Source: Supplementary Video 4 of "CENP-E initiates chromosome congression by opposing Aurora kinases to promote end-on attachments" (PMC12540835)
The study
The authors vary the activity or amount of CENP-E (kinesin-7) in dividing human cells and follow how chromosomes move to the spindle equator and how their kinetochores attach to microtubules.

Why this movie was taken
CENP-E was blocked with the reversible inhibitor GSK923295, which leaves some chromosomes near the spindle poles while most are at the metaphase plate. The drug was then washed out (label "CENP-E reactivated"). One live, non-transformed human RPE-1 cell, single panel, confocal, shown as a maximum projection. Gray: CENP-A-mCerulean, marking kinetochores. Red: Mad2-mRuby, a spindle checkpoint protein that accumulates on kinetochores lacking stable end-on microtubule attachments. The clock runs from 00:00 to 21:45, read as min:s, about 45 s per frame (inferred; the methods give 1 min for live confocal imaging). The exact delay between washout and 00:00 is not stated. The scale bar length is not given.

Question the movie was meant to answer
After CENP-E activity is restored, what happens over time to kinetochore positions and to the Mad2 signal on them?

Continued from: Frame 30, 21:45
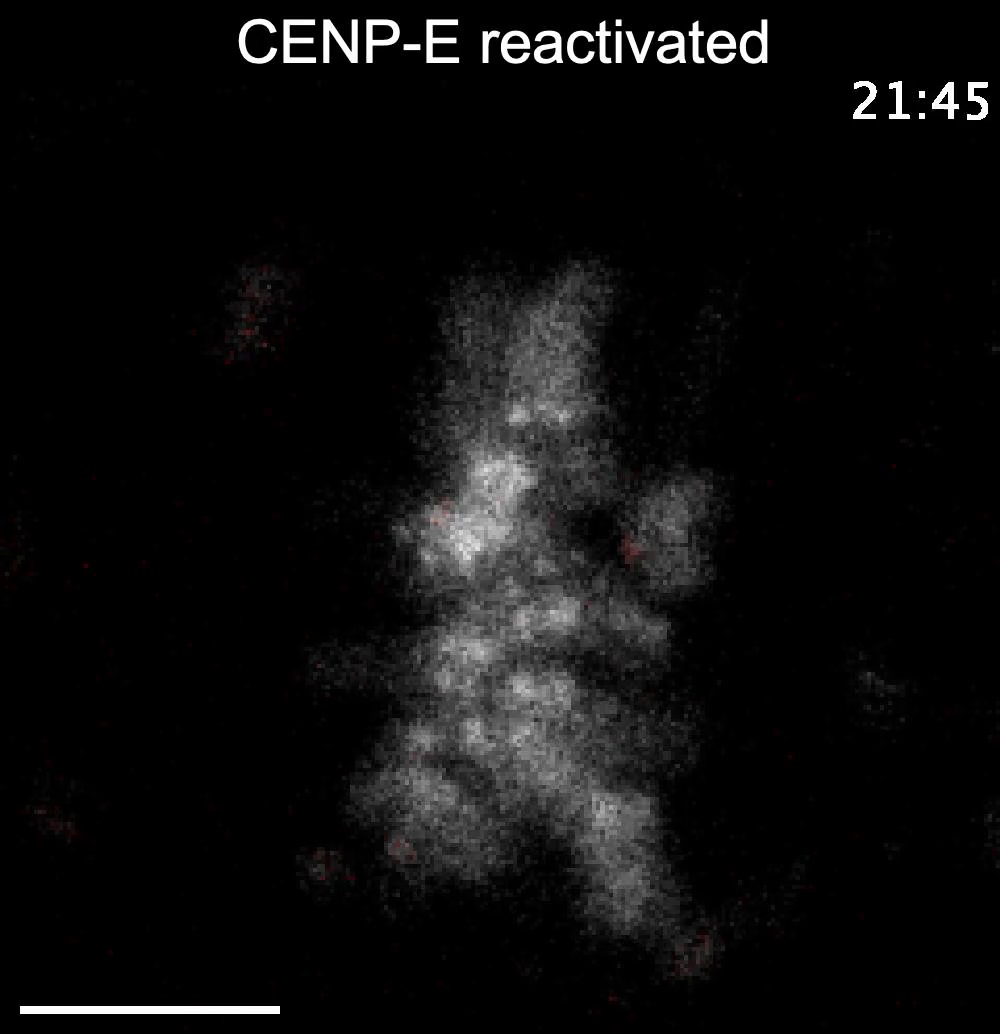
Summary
Kinetochores must capture microtubules from both poles. CENP-E can move them toward the equator along lateral contacts, and Mad2 marks those without stable end-on attachment. At 00:00 a nearly Mad2-free plate coexists with strongly Mad2-positive chromosomes at both poles. The first pole's chromosomes step inward at 03:00, but clear movement from both poles comes by 04:30. Chromosomes then advance unevenly, with stalls, reversals and bursts (05:15–12:00), as expected if each depends on its own microtubule contacts. The leading first-pole kinetochore covers about one scale-bar length in 21:45.

One first-pole chromosome loses Mad2 sharply beside the plate at 12:45–13:30 and appears to merge with it by 18:00, although faint CENP-A still lies just outside the plate there at 21:45, so full joining is uncertain. The other first-pole chromosome overlaps the plate's edge at 21:45 with weak Mad2. The opposite chromosome is closer but still separate. Aligned chromosomes oscillate throughout without clear Mad2 gain. Anaphase does not begin, and remaining Mad2 suggests the checkpoint is still active.

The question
The movie answers the first half well: polar kinetochores move toward the equator (compare 00:00, 06:45, 15:00 and 21:45), and they are still clearly Mad2-positive when they start. Movement therefore begins before Mad2 loss is complete.

The Mad2 half is harder. Mad2 fades gradually from the start, far from the plate as well as near it. By 10:30 the congressing chromosomes keep roughly 15–30% of it and the off-axis kinetochores 35–40%; by 21:45 all keep only a few percent. Mad2 in the cytoplasm fades as fast, while CENP-A falls only by about a quarter, so bleaching of the Mad2 reporter explains much of the decline. Some extra loss during congression is possible. The firmest local signs are the sudden drop on one chromosome at 12:45–13:30 and unequal Mad2 on sisters of the same chromosome.

Other work disagrees on order: a review describes CENP-E moving chromosomes before stable end-on attachment (PMC5372006), whereas a related study proposes that CENP-E promotes congression by stabilizing end-on attachments near the pole (PMC12540731). Gradual Mad2 loss here cannot decide between them. This is one cell without an inhibited control. In the paper's other movies, a still-inhibited cell keeps chromosome groups at both poles past 90 min, while a reactivated one looks aligned by 36 min and is in anaphase by 50 min; those movies lack Mad2.

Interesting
1. Sisters can differ. Mad2 remains on the plate-facing side of late-congressing chromosomes (15:00, 21:45) but not the outer one, which bleaching cannot produce. The outer sister may attach end-on first. Confidence is moderate: the opposite chromosome's Mad2-free CENP-A mass looks too large for one kinetochore and may include chromosome arms. Imaging HEC1, Mad2 and microtubules at higher resolution would test it.

2. A chromosome at the second pole loses Mad2 without congressing (02:15–05:15). Its plate-facing kinetochore loses more than half its Mad2 while CENP-A dims much less, and the pair beside it stays bright. Perhaps both sisters attached to the near pole; it then leaves focus. Labelled tubulin would show this.

3. The two off-axis kinetochores differ from the polar ones. The one near the first pole moves inward until about 07:30, more than half as far as the leading polar kinetochore, then later slips partly back; the one at the plate's end makes no progress. Part of the early movement may therefore be shared by that half-spindle. Labelled poles would separate the two.

4. Diffuse CENP-A spreads beyond kinetochore-sized spots, lying equatorward of a first-pole Mad2 focus at 03:00 and trailing poleward of the opposite one at 15:00. Overexpressed CENP-A can mislocalize to non-centromeric chromatin (PMC5564523), so these may be arms revealing chromosome orientation. This is a guess; a DNA dye and endogenous tagging would test it.

